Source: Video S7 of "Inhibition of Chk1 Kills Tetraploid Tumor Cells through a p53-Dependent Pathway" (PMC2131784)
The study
The authors compare diploid human colon cancer cells (HCT116 and RKO) with tetraploid clones derived from them, which carry twice the chromosome content. They deplete or inhibit Chk1, a cell cycle checkpoint kinase, and examine cell division and cell fate.

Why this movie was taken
It is one of a set of live recordings of tetraploid RKO cells transfected with a small interfering RNA against Chk1, with monitoring 48 h after transfection. The cells stably express histone H2B fused to GFP (green), which marks chromosomes and so shows nuclei and chromatin in living cells; cell outlines are not labelled. Single panel, 192 by 193 pixels, 91 frames. The cells were kept at 37°C in 5% CO2 and observed at intervals on a laser-scanning confocal microscope (Zeiss LSM 510). The time between frames, total duration and scale are not given, and no clock or scale bar is visible in the frames supplied.

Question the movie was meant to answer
How do the chromosomes of Chk1-depleted tetraploid cells behave during division, and what becomes of the cells?

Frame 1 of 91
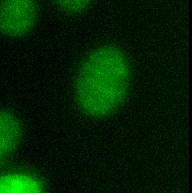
These are tetraploid RKO colon cancer cells, carrying twice the chromosome content of their parents, and H2B-GFP built into their nucleosomes reports where the DNA is and how tightly it is packed. In a normal cycle, Chk1 restrains the CDK-activating Cdc25 phosphatases while DNA is unreplicated or damaged, so cells enter mitosis only once the genome is ready; other work also ties Chk1 to the spindle checkpoint, which delays anaphase until kinetochores are properly attached. With Chk1 depleted by siRNA, a cell could enter mitosis too early or separate its chromosomes before they are aligned, and a tetraploid cell has twice as many to sort, possibly with extra centrosomes. The recording asks how such a division goes and whether the cell survives it.

For now the central cell is in interphase. Its chromatin is decondensed, filling a smooth oval nucleus with faintly mottled H2B-GFP and no resolved chromosomes, so the nuclear envelope is probably intact. H2B alone cannot separate G1, S and G2. Most neighbouring nuclei, cut off by the field edge, look similarly diffuse. One is much brighter, which could mean higher H2B-GFP expression, more compact chromatin or a better focal position; this single frame cannot decide.

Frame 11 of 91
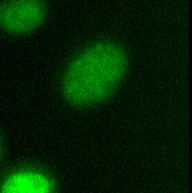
The central cell is still in interphase: its H2B-GFP stays diffuse inside a smooth oval outline, with no condensing threads that would announce prophase. So loss of Chk1 has not pushed this cell into mitosis during this interval, though how much Chk1 remains and where it stands in the cycle are unknown.

The nucleus itself is mobile. Its long axis swings progressively by a few tens of degrees while the chromatin texture stays much the same. In other cultured cells, microtubule motors and actin cables coupled to the envelope through LINC complexes turn the nucleus; here that, or the whole cell reorienting as it crawls, is probable, and without labelled outlines they cannot be separated. The neighbouring nuclei shift in different directions, one almost leaving the field, which argues against simple stage drift.

The bright neighbour remains bright without resolving into a mitotic figure, so higher H2B-GFP expression now looks somewhat likelier than brief mitotic compaction, though lasting condensation remains possible.

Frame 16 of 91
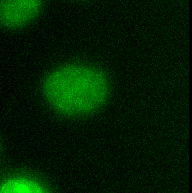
The central cell remains in interphase, but its nucleus is becoming more compact in outline. It shortens along its long axis while its width hardly changes, going from about 1.5 to about 1.25 times as long as wide, mostly in the last frame. It is rounder, though still slightly oval. H2B-GFP stays diffuse, with at most a slight gain in brightness, no added grain and no threads, so chromosome condensation cannot be claimed.

The cell may be loosening its adhesions, relieving the actin tension that stretches and flattens the nucleus. In other cultured cells such rounding accompanies mitotic entry, as CDK1 activity dismantles focal adhesions, but ordinary migration or tilting of an ellipsoidal nucleus through the confocal section would look similar.

The nucleus also keeps turning and travels toward the bright neighbour, mainly after frame 13, while the upper neighbour moves the opposite way, so the cell is probably crawling or reorienting. The bright nucleus shows no mitotic figure, again favouring high expression.

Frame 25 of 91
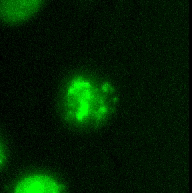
The central cell has entered mitosis, and its chromosomes are now being gathered unevenly. Through frame 19 the chromatin stays mostly diffuse. From frame 20 to 22 H2B-GFP becomes steadily grainier and the nucleus indents on one side; in other cells, prophase microtubules around the centrosomes can dent the envelope like this. By frame 23 bright clumps lie within an irregular outline, so the envelope has probably broken down. The rounding noted earlier may have been preparation for mitosis, though the nucleus elongated again before condensing.

At frame 24 the condensed chromosomes form a ring around a dim centre, an arrangement common in other cells just after envelope breakdown, when the early spindle holds chromosomes around its sides. One frame later the ring has given way to a bright, bent bar with separate clumps to one side. This fits prometaphase: spindle microtubules are probably drawing chromosomes toward a plate. Stragglers are normal at this stage, so they do not yet show a Chk1 defect; a multipolar spindle or fragmented, under-replicated chromosomes remain possible. Apoptotic condensation could also make clumps, but graining followed by a ring and a plate-like bar favours mitosis.

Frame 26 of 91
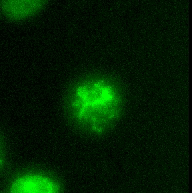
The chromosomes are still being moved about in prometaphase and have not settled on one plate. Within a single interval, the bent bar of H2B-GFP has given way to a branched figure: a band crosses the cell, with arms running off both ends and partly enclosing a dimmer space, while a faint clump lies apart at the far side. No separated sister sets are visible, so anaphase cannot be claimed.

A spindle with more than two poles would place chromosomes along several joined plates and give such a branched outline. That is plausible here, since tetraploid cells often carry extra centrosomes, but the poles are unlabelled. A bipolar spindle that is rotating, with chromosomes still congressing, could look similar in one optical section, so the bar of frame 25 was probably not a stable plate. Whether the branches persist or merge should help decide. Chk1 loss cannot yet be blamed.

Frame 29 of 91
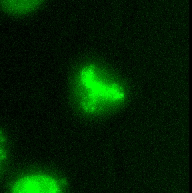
The cell is aligning its chromosomes into a three-armed metaphase figure, which makes a multipolar, probably tripolar, spindle the leading explanation. The loose prometaphase chromosomes draw together into a rough bar at frame 27. By frame 28 they form two strong arms meeting in a V, with scattered clumps below, and by frame 29 those clumps seem to have joined the junction as a third, dimmer arm. Three spindle poles would produce this Y because each pair pulls chromosomes to the midline between them.

The figure also seems to rotate by a few tens of degrees between frames 28 and 29 while keeping its branches, so the branching is unlikely to be just a turning bipolar plate. The weak arm may hold fewer chromosomes or lie partly out of focus, and a fourth pole could be hidden.

Extra centrosomes from tetraploidy or pole splitting are both possible causes; Chk1's role remains unproven. No sister sets have separated, so anaphase is not yet visible.

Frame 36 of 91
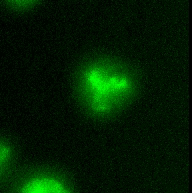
The cell is holding its chromosomes in a three-armed metaphase, which strengthens the tripolar-spindle explanation: the Y of H2B-GFP persists throughout, with no sister sets moving apart. The figure rocks rather than spins, turning by tens of degrees one way by frame 30, back by frames 33 to 34, and further by frame 36. In other cells, dynein at the cortex pulling on astral microtubules swings the spindle this way, and three poles could make that pull unsteady.

Alignment is still imperfect. Faint chromatin sits beside the strong arm at frame 31 and forms a looser strand at frame 33, then is no longer distinct at frame 34; it could be chromosomes being recaptured, or part of a fourth plate passing through the section. The softer figure at frame 36 is probably defocus, not decondensation.

The hold without anaphase has several possible causes. Some spindle-checkpoint restraint may remain despite Chk1 siRNA. Multipolar spindles also hold metaphase longer where Chk1 was not depleted, on average 91 against 34 minutes in HEK293 cells (PMC2289843), and Chk1-depleted cells have themselves been reported to block in metaphase (reviewed in PMC7574881). Without a known frame interval the delay cannot be judged abnormal.

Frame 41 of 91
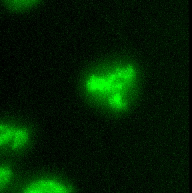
The cell is still holding its chromosomes in the three-armed metaphase, so the tripolar geometry looks stable rather than a passing stage of congression. The spindle itself is not at rest: after a short swing the other way at frame 37, the strongest arm turns steadily by roughly 70 to 80 degrees through frame 40, then nearly stops, probably because cortical pulling on three sets of astral microtubules is unbalanced.

Alignment remains imperfect. Faint chromatin reappears between two arms at frames 37 and 38, and the lower arm looks hollow at frames 39 and 40, perhaps a plate tilted so that chromosomes ring the spindle microtubules. By frame 41 a dim gap partly separates that arm from the junction. This could foreshadow separation, but without paired sister sets moving apart, focus or tilt explains it equally well.

A neighbour at the edge of the field shows much brighter, lobed chromatin at frame 41, with a second bright mass beside it. It may be dividing too, but a misshapen or dying nucleus would look similar while so much lies out of view.

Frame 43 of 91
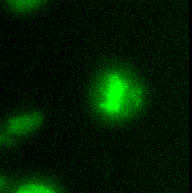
The cell is still in mitosis, but its three-armed figure is no longer visible in this section. At frame 42 the chromatin spreads into a broad, roughly round field, dim in the middle with brighter clumps around the rim. By frame 43 most of it forms one dense bar, with a fainter band to one side and a small protrusion near one end.

Probably the spindle tipped out of the focal plane, presenting a plate face-on, perhaps as a ring of chromosomes around the spindle microtubules, and then edge-on; the side band would be another plate out of focus. Alternatively, the plates really rearranged. Other multipolar cancer-cell spindles switch polarity several times before anaphase (PMC2289843), and dynein or HSET can cluster poles into a nearly bipolar spindle. The spread at frame 42 could suggest early anaphase, but the compact bar that follows argues against it.

Beside the field edge the bright, lobed chromatin is replaced at frame 43 by a dim, smooth oval with a second faint piece behind it. The oval may be a daughter of that cell, the same nucleus seen at another level, or a different cell; what entered between frames cannot be traced.

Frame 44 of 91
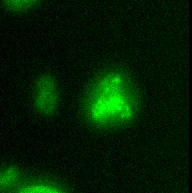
The cell again holds its chromosomes in a three-cornered figure, so the single bar of frame 43 was not lasting pole clustering into a bipolar spindle; it was probably one view of a tilting multipolar spindle, though a brief rearrangement of poles would also fit. The densest H2B-GFP now sits at a junction with two lower arms splayed from it, while a broader, dimmer arm rises to a small clump at its tip. Three plates between three poles would give this shape, with the dim arm perhaps tilted out of the section. The softer, spread chromatin could also mean that plates are loosening or that sisters are beginning to part, but no paired sets with a clear gap are visible, so anaphase cannot be claimed.

A dim oval nucleus now lies closer to the mitotic cell, its long axis turned upright, and another faint piece lies by the field edge. If the oval is the one from frame 43, it has moved about its own length in a single interval. Fast crawling, or a just-divided daughter pulling away from its sister, could do this, so the jump does not by itself say how many minutes separate the frames.

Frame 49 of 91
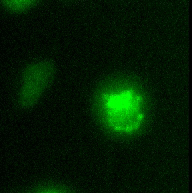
The cell is still holding its chromosomes in mitosis, with three plates that keep re-forming rather than separating. By frames 45 and 46 the H2B-GFP is again a clear Y, which weakens my suggestion at frame 44 that the plates were loosening and favours a tilting tripolar spindle.

The geometry then becomes harder to read. At frames 47 and 48 the figure keeps three corners, but the upper arm broadens and dims while a dim gap partly isolates one lower clump. By frame 49 a dense block adjoins a dimmer, rounded field rimmed with small clumps, much like the rimmed pattern of frame 42. Probably one plate is now seen nearly face-on, its chromosomes ringing the spindle microtubules, with the others stacked edge-on. Early anaphase or cohesion fatigue, in which prolonged spindle pulling separates sisters without true anaphase, could also scatter chromatin, but no paired sets move apart.

The continued hold fits residual checkpoint restraint, though a long metaphase is also usual for multipolar spindles without Chk1 loss (PMC2289843). The dim neighbour stays diffuse and fades by roughly a third at similar size, as its cell flattens or its chromatin loosens further; a change of focus could contribute.

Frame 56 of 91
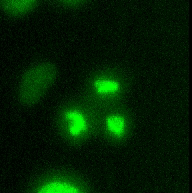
The cell has entered anaphase and divided its chromosomes three ways, strong evidence that the spindle was tripolar. Through frame 55 the chromatin stays one joined mass, still tumbling and ending as a broad, angular figure. One interval later, three compact H2B-GFP masses stand well apart at the corners of a triangle. The largest is concave on its outward side, as expected if its chromosomes are gathered around a pole there. Lasting pole clustering and cohesion fatigue now look unlikely.

The abrupt split fits APC/C activation, although one interval is too coarse to show whether all three plates parted together. In other multipolar cancer cells sister separation is often unsynchronised, and cells pass into anaphase with checkpoint proteins still on the kinetochores and separase not fully activated (PMC2289843). Anaphase here could therefore follow a satisfied checkpoint or slippage past it, and neither needs Chk1 loss.

Each pole would receive sisters from its two flanking plates, so the sets are probably aneuploid; their sizes look unequal, though one section cannot measure DNA content. No clear bridges or laggards appear in this plane. A fourth set could lie outside it, and cytokinesis cannot be judged without labelled outlines.

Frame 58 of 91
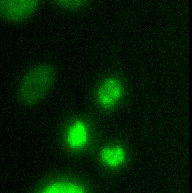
The cell is leaving mitosis and turning its three chromosome sets into three separate nuclei. The sets lose their bar and crescent shapes and round up by frame 57. By frame 58 the upper one is larger, dimmer and mottled, as expected when falling CDK1 activity lets chromatin decondense and envelopes re-form, though no envelope marker confirms this. The lower set is grainy and notched, while the left one stays densest; it may hold more chromatin, decondense later or simply sit better in focus.

Separation continues unevenly: the upper and lower sets move much farther apart, while the left and lower sets hardly do. Anaphase B spindle elongation or daughter cells pulling apart could do this. The faint haze between the sets, probably unbound cytoplasmic H2B-GFP, fades, especially beside the upper set. That hints at furrowing, but nuclear import would also remove it, so three-way cytokinesis remains unproven.

No fourth set or bridge has appeared, further supporting a tripolar division.

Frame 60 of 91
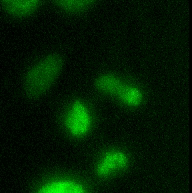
The three daughter nuclei are moving further into G1-like organisation, loosening their chromatin and taking on irregular shapes. The left nucleus, the densest at frame 58, steadily dims and enlarges into a teardrop, so it was probably decondensing later than its sisters. The lower one stays compact at frame 59, then stretches into a bent, lobed form. None is shrinking into hypercondensed beads, so apoptosis is not evident.

The upper nucleus changes most abruptly, from a rounded mass at frame 59 to a long dumbbell with one dim and one brighter lobe. Respreading or crawling may be stretching it, or its envelope may have formed around loosely gathered chromosomes. A hidden fourth nucleus coming into the section is unlikely, because the total H2B-GFP signal of the dumbbell is no greater than that of the rounded mass it replaced.

The left and lower nuclei, which had barely parted before, now separate clearly, and the last haze between the sets falls almost to background by frame 59, while neighbours shift little. This favours daughters spreading apart and probably some cytokinesis, but unlabelled outlines leave that unproven.

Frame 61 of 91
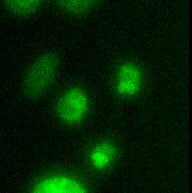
The three daughter nuclei are no longer behaving alike. The left one keeps decondensing, swelling from a teardrop into a broad, rounder nucleus with mostly diffuse H2B-GFP, as expected of a cell settling into G1.

The lower one departs from this: its bent, lobed chromatin becomes a rounder profile with one very bright clump against a dimmer remainder. The bright part shrinks and intensifies while the whole outline keeps about the same area. This is the first hint of renewed compaction since mitosis. Early apoptotic condensation, plausible in a daughter missing essential chromosomes, would look like this, but so would a lobe folding over or tilting into focus, which the unchanged outline favours. One frame cannot decide; fragmentation or persistent shrinkage would favour death.

The upper nucleus shortens from a dumbbell into an oval, brighter in its lower half. The dumbbell was therefore a transient shape, probably a pliable nucleus being stretched or turned. No separate fourth nucleus emerges, which supports the count of three daughters.

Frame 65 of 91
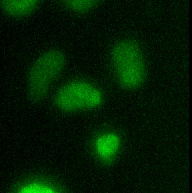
Two of the three daughters are settling into G1-like interphase while the third lags. The upper and left nuclei enlarge and dim as their H2B-GFP spreads evenly, which fits continuing decondensation and nuclear import, and probably also flattening as the cells readhere. The upper one bends at frame 63, then lengthens into a smooth oval. The left one rounds out, then stretches sideways by frame 65, so its envelope still looks pliable.

The lower nucleus opens at frame 62 into two lobes and stays notched through frame 64, so the bright clump of frame 61 was probably a folded or tilted lobe and not the start of apoptosis. At frame 65 it becomes compact and brighter again, with a dim tail, but does not fragment. It may have inherited fewer chromosomes, or its cell may still be rounded and turning; a daughter under stress remains possible. So far all three survive, whatever chromosome imbalance they carry.

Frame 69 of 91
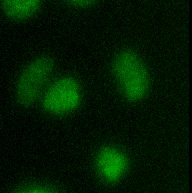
The lagging lower daughter is catching up with its sisters: its nucleus stays small and dense through frame 68, then at frame 69 becomes larger and dimmer, with H2B-GFP grading off from one brighter end. This fits delayed chromatin decondensation and perhaps flattening as the cell spreads, though a tilt or focus change could contribute. It has not fragmented, so the compaction at frame 65 now looks less like early apoptosis.

The daughters also move independently. The lower nucleus travels away from the others mainly by frame 67, whereas the left one rounds up and shifts beside the dim neighbour mostly over the last two frames; the upper one only drifts slightly and stays a smooth oval. Such unlinked timing is hard to explain by stage drift or by nuclei sharing one cytoplasm, which strengthens the case for three-way cytokinesis, though without labelled outlines it is still inferred. All three persist as interphase-like nuclei, so any chromosome imbalance has not visibly killed them yet.

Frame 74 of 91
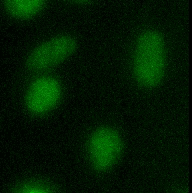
The lower daughter has now reached the same interphase-like state as its sisters, so its lag looks like delayed nuclear rebuilding, with no sign of early death. Its bright end fades by frame 70, and the nucleus then grows into a smooth, dimmer oval with even H2B-GFP, as expected if chromatin keeps decondensing, import swells the nucleus and the spreading cell flattens it. The left daughter stays compact and brightest, perhaps because its cell is less flattened; brightness in one section cannot reveal its chromosome number.

The daughters are probably crawling as separate cells. The upper nucleus elongates, swings upright and moves away, the left one drifts steadily the other way, and the lower one wanders before turning back toward them. The dim neighbour rotates as it slides past the left daughter, suggesting the two cells jostle for space. This independence further supports three-way cytokinesis. All three remain intact, but whether they can replicate or divide again is unknown.

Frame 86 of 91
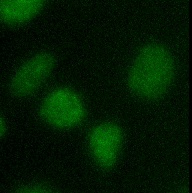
All three daughters remain in interphase and are still building larger, flatter nuclei, with no chromatin fragmentation or new mitosis. The left daughter changes fastest: between frames 74 and 76 its compact nucleus broadens and dims, then stays a rounded triangle. This supports my guess that its earlier brightness reflected a less flattened cell, as the same H2B-GFP spread over a wider area would look fainter. The upper nucleus widens more gradually from a narrow oval to a broad, dim one, probably through spreading and continued nuclear growth.

The lower nucleus grows little, becoming wedge-shaped and staying the smallest. It may have inherited less chromatin, but crowding or weaker spreading could also explain this. The left daughter reverses its drift and approaches it, while the dim neighbour slides away, so the cells still seem to crawl independently.

The daughters have now survived about as many frames as the mitosis lasted, so any aneuploidy has not been rapidly lethal; later death or arrest remains possible.

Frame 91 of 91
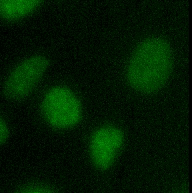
All three daughters end the recording in interphase, with little change over this interval: H2B-GFP remains diffuse and none of the nuclei condenses, fragments or re-enters mitosis. The left daughter's nucleus eases from a rounded triangle into a smoother, slightly narrower oval, mainly after frame 88. The lower one stays the smallest and becomes a lopsided wedge with a shallow indentation along one side by frame 91. Shifting cytoskeletal tension on pliable envelopes probably explains both, although tilt could contribute. The upper nucleus stays broad and dim, and the three remain well apart, with no sign of pairing into one binucleate cell.

The movie therefore shows one tetraploid cell holding a three-armed metaphase, separating its chromosomes three ways and leaving three nuclei intact 35 frames after anaphase. The lower nucleus also carries about a fifth less H2B-GFP signal in this section than its sisters, which fits uneven inheritance, but aneuploidy and three-way cytokinesis remain inferred. Tetraploid cells can become multipolar without Chk1 loss (PMC3208627), and an untreated tetraploid RKO cell filmed in the same study also appears to split its chromatin into at least three masses, so this cell cannot show that depletion caused its division. Later arrest or death remains possible.

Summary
Mitosis depends on spindle poles pulling paired chromosomes into alignment, with a checkpoint delaying anaphase until kinetochores are attached. Chk1 normally limits premature mitotic entry and, in other work, supports this delay. Here one tetraploid RKO cell, transfected with Chk1 siRNA, stays in interphase with diffuse H2B-GFP through about frame 20, condenses its chromatin at frames 21 to 23, and shows a prometaphase ring at frame 24. By frame 29 its chromosomes form a three-armed plate, best explained by a tripolar spindle. The cell stays in metaphase for roughly 27 frames while the figure rocks and tilts, briefly resembling a single bar at frame 43 and a rimmed field at frames 42 and 49. Between frames 55 and 56 it enters anaphase and separates its chromatin into three masses. These decondense into three interphase nuclei, one lagging until about frames 69 to 74. All three remain intact at frame 91, and their independent movements suggest three separate cells. The frame interval is unknown, so durations in minutes cannot be given.

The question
The movie answers this partly. It shows clearly that this cell's chromosomes adopt a three-armed metaphase (frames 28 to 41 and 44 to 48) and segregate three ways (frame 56). It also shows that three nuclei re-form and persist without fragmentation or another mitosis for 35 frames (frames 56 to 91). Three-way cytokinesis and aneuploidy are likely but inferred, since membranes, spindle poles and individual chromosomes are not labelled and a single section could miss material. Other recordings from the study warn that daughter nuclei can end up paired in binucleate cells; here the nuclei stay well apart to the end. Later fate is unanswered. One cell, without a measure of its remaining Chk1, cannot show that depletion caused the multipolar division: tetraploid cells do this without Chk1 loss (PMC3208627), and an untreated tetraploid RKO cell in the same study also appears to split its chromatin at least three ways.

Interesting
First, the cell holds metaphase for many frames and then parts all three sets within one interval. Spindle-checkpoint restraint may survive Chk1 siRNA, perhaps through residual Chk1. But multipolar metaphases are long without Chk1 loss and often end by slipping past the checkpoint (PMC2289843), and Chk1 depletion has itself been reported to block metaphase (reviewed in PMC7574881). Even the delay is uncertain: a Chk1-depleted cell that divided in two spent about 12 frames in mitosis against about 33 here, but its chromatin also decondensed in two to three times fewer frames, so its frames may simply be further apart. Confidence is low; a known frame interval, imaging Mad2 or BubR1 at kinetochores, blotting Chk1 and adding an Mps1 inhibitor would test it.

Second, the chromosome figure rocks by tens of degrees and briefly looks like a bar at frame 43. Unbalanced cortical pulling could cause the rocking. Tilt probably explains the bar, though multipolar spindles elsewhere do switch polarity before anaphase (PMC2289843). Confidence in real spindle motion is fairly high, in its cause low; three-dimensional imaging of centrin and tubulin, with dynein or HSET inhibition, would separate these.

Third, the lower daughter decondenses last, keeps the smallest nucleus and ends with about a fifth less H2B-GFP signal in the section than its sisters. It may have inherited fewer chromosomes, though weaker spreading or an off-centre section could look similar. Confidence in the lag is moderate, in its cause low; whole-volume H2B measurement, single-cell sequencing and longer tracking would test it.

